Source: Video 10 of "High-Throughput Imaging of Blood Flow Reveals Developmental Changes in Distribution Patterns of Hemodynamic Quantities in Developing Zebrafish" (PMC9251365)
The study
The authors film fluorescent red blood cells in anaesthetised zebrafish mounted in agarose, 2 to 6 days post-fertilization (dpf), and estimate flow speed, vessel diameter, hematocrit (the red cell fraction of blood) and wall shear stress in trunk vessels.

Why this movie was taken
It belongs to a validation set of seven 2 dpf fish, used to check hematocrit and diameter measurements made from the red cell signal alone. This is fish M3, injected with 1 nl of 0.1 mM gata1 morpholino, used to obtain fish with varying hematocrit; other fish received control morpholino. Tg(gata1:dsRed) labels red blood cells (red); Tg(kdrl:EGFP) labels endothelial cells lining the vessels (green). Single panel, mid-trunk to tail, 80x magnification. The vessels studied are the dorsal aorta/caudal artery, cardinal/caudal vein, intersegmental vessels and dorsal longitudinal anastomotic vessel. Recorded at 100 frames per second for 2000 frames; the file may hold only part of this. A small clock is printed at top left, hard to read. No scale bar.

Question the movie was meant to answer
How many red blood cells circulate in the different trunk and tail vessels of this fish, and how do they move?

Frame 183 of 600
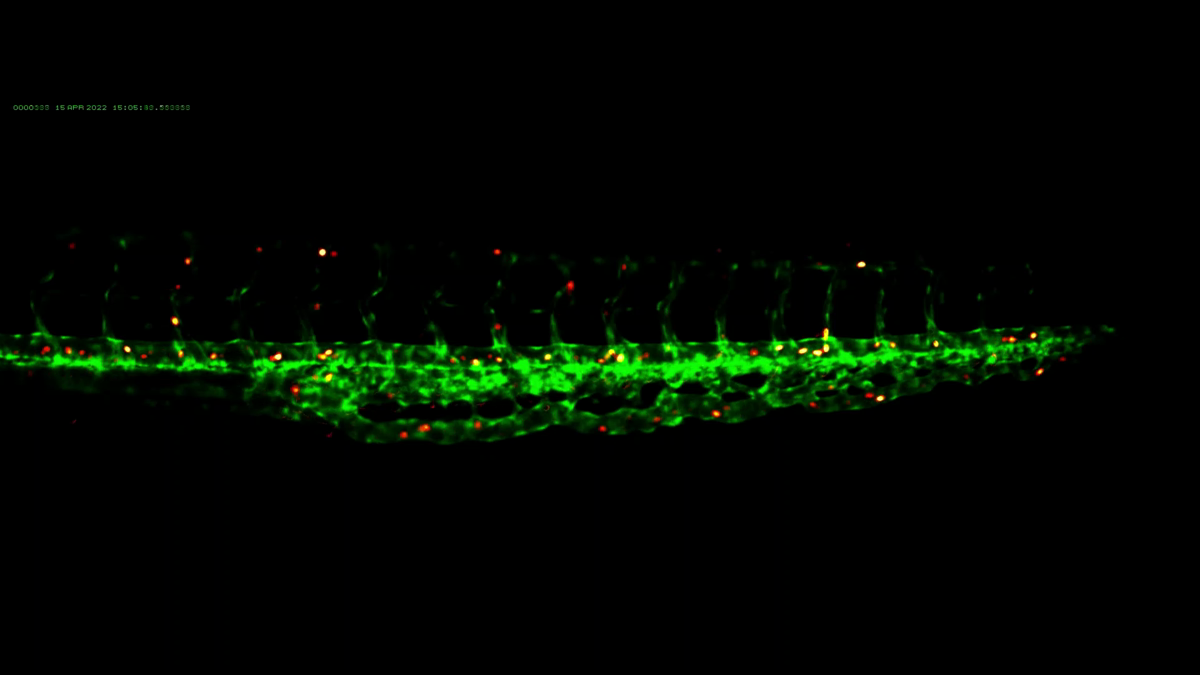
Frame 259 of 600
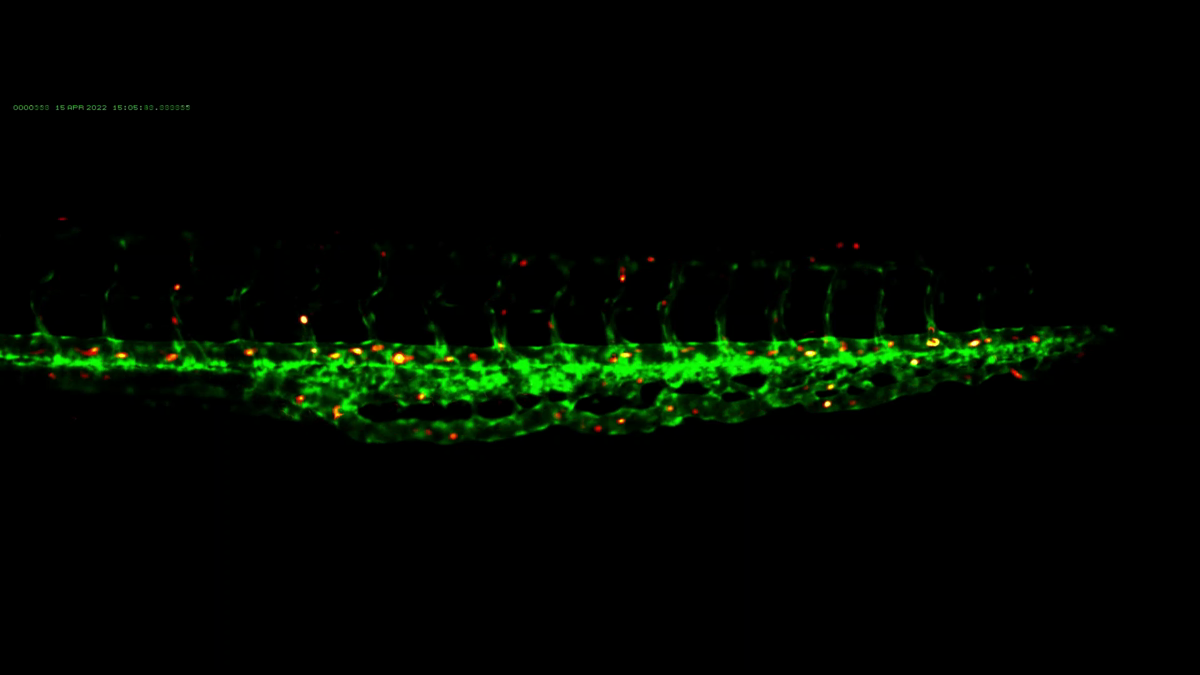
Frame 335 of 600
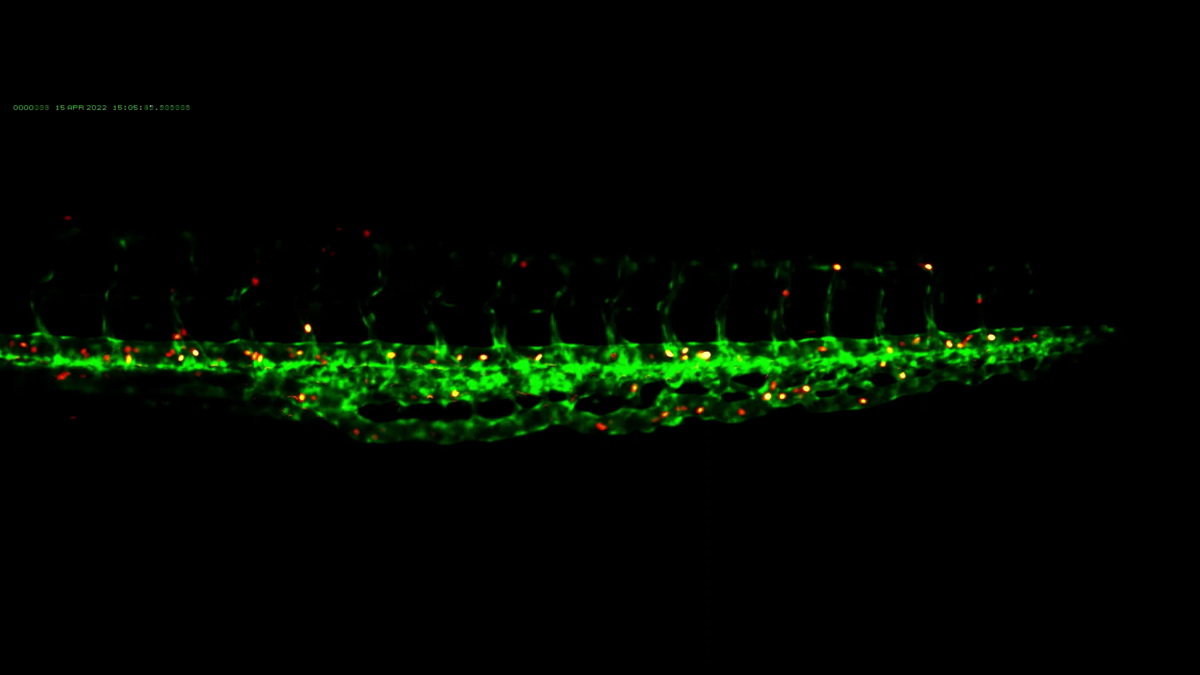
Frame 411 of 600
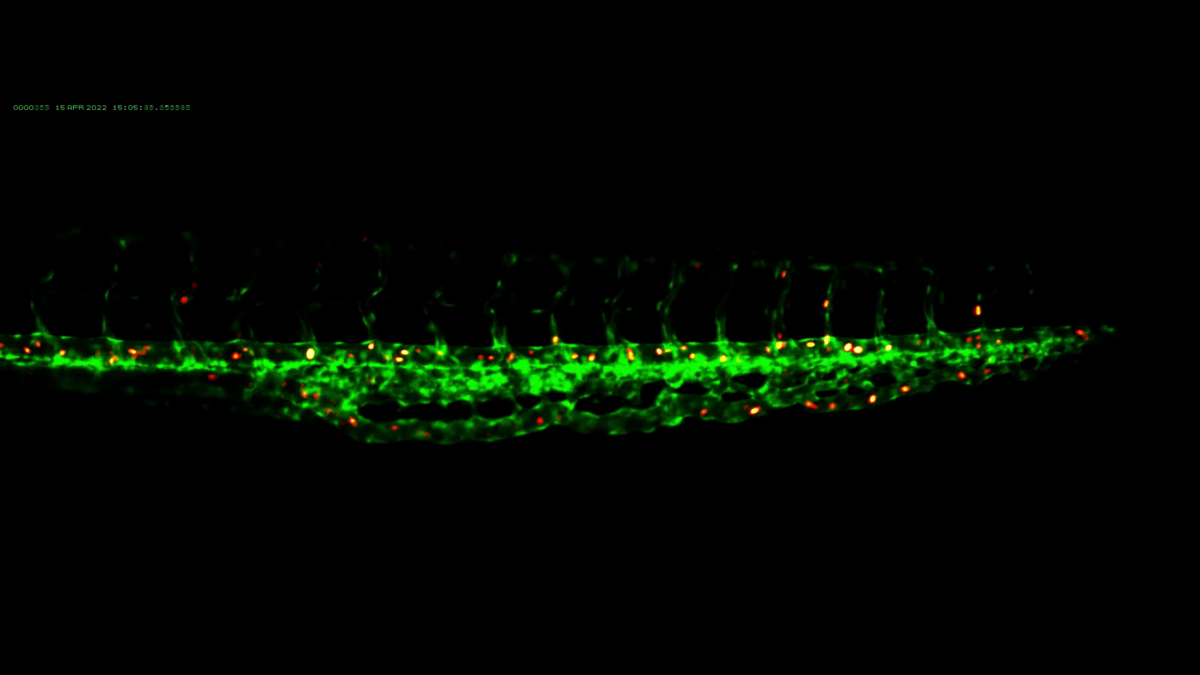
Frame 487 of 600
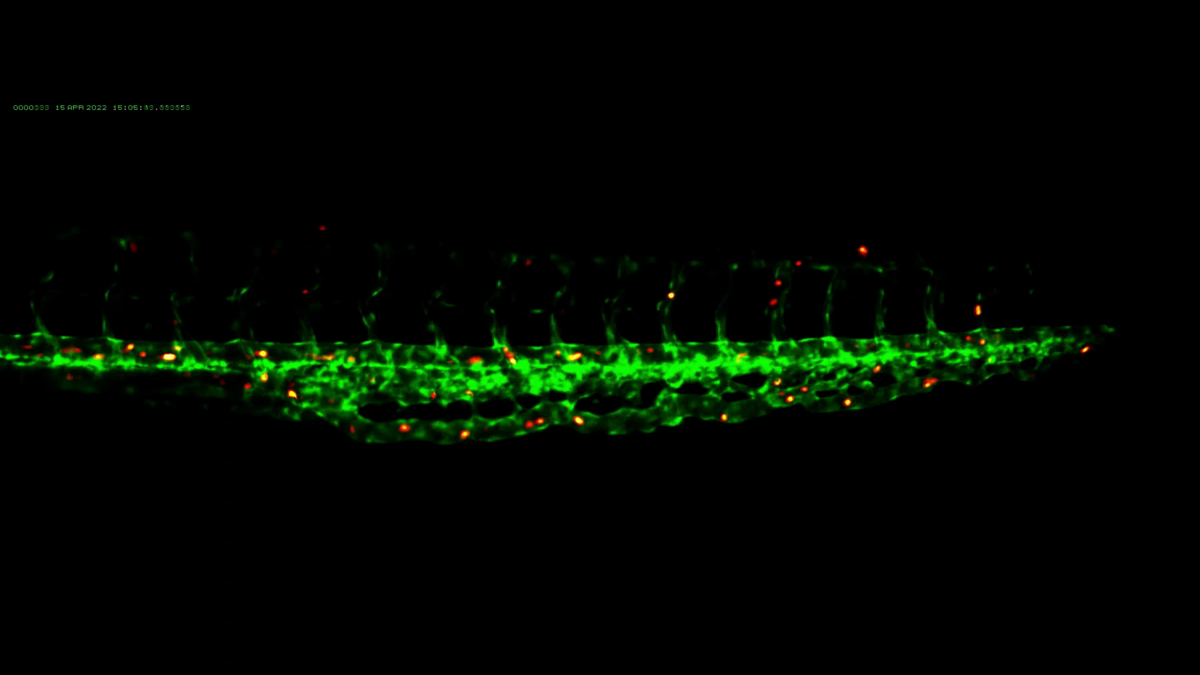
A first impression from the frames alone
A single red cell seems to stop drainage of a whole venous branch for about seven seconds, then clears by itself. Seen: a bright cell drops into the lower branch, holds nearly the same height from about 197 to 320, then creeps to the axial vessel band by about 410. A fainter cell behind it makes little progress until the first has cleared, then descends. Inference: the first cell plugs the lumen by a tight fit or weak wall contact and the column behind it cannot advance. Cells passing beside it probably use the contralateral branch. Reversible one-cell plugging would make branch flow intermittent even with steady arterial supply.

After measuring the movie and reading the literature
One blood cell stops a vein branch, briefly
In one two-day-old zebrafish, a single red blood cell was held near the bottom of one small trunk vein for about seven seconds, and no other cell got through that vein until it slipped out, while a vein lying over it in the image kept carrying cells.

This is one event in one vessel of one fish, without a plasma tracer or a view of the lumen; the cause of the hold is therefore untested.

Path kymographs separate two venous branches, A and B, that cross in projection at the anterior end of the caudal plexus. Cells keep distinct sides and swap order at the crossing, so these are probably the left and right vessels. A bright cell drops down A, halts by frame 197, creeps 6 px until 320, then faster, and leaves at about 408. The heartbeat of 60 cycles in 600 frames matches the 180 bpm the paper gives for a sibling at about 30 frames/s, making the hold about 7 s.

In that time 0 cells crossed mid-A, against 10 before and 6 after. The neighbouring arterial vessel did not fall off (11, 15, 10 cells) and B carried on without rising (6, 4, 4). Cells seen passing the held one come down B.

The trailing cell lies in the same lumen. It swings 2-3 px with each heartbeat yet drifts only about 18 px in 190 frames, while the held cell scarcely swings. So the held cell looks gripped rather than afloat in still plasma, and the trailing cell runs on once it leaves. Six other A cells crossed the hold site in 1-5 frames, so a permanent narrowing is unlikely. Fit, adhesion and a brief narrowing remain open.

Several results do not help. Short-term steps of the two cells do not correlate. The blocking cell is not shown to be large. Its earlier halt at the dorsal bend did not stop A. Other long holds in this fish show no held follower, and one, at the tail end, pulses like stagnant fluid. No sibling of five repeats the full pattern; control C1 stops three venous cells together for about 1.7 s. Nothing here links the hold to the morpholino.

The source paper reports no such stop: it mentions sporadic cell entry and rejects overlapping vessels, and its supplement gives only hematocrit and diameters for this fish. The nearest work shows red cells almost blocking zebrafish intersegmental arteries, and seconds-long stalls are known in mouse capillaries. The first reader's observation holds, including "before the first has cleared"; the inference of plugging is likely, at about 65%, but not proved. It is a clear example of a known kind.

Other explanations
1. Pressure balance: A stops for network reasons and the cell sits in still plasma. About 18%. For: the ISV at x975 in this fish holds a cell that pulses with the heartbeat, C1 stops three cells together, and the DLAV supply counts do not rise. Against: the held cell does not pulse while the trailing one does, and release follows its exit.
2. A brief narrowing of the outlet, with the cell as marker rather than cause. About 15%. Not excluded; a fixed narrowing is argued against by six fast passages.
3. The two cells lie in different vessels. Below 5%: the trailing cell follows path A and crosses s118 at 419.
4. Frozen or spliced frames. Below 1%.
5. Chance gap in a sparse stream: P 1e-4 to 1e-5 under a Poisson model, though real flow is burstier than Poisson.

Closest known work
PMC5747476 (opened by keyword), nearest: in 4 dpf zebrafish trunk a red cell almost blocks an intersegmental artery, slows flow in it and so fewer cells enter. Same: near-occlusion by single cells, same network and reporter. Differs: moving cells in arteries; no seconds-long hold of a venous ISV in the passages read. What is left as new is one example of a seconds-long hold in a vein, with the cell behind it swinging in place.
PMC12340613 (opened by keyword): brief stalls, a few seconds, of single mouse cortical capillaries, including healthy mice. Other tissue; blocking cell not followed.
PMC12431238 (opened by keyword): transient occlusions of zebrafish brain vessels by mycobacterial microcolonies, minutes to hours. Other cause.
PMC10721208 (opened by keyword): zebrafish ISV flow model; no stall found with the words searched.
PMC10495839 (listed in a check, not opened): capillary stalling detection.

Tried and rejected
Frame repetition or splicing: none. First tracker of the trailing cell failed (threshold too high, jumped to B cells); replaced by path kymographs and a path tracker. B taking over A's load: not seen, 6/4/4. Step-by-step coupling of the two cells: not found, r -0.12. Oversized blocking cell: not supported, 21-25% of thresholded blobs are as large, with blur and doublets as caveats. Fixed narrow spot: not supported by six traceable cells. Block during the earlier halt at the DLAV bend: no, a cell crossed A at 160. Generality: the other long holds in this fish (x975, x931, x552) do not show a held follower.

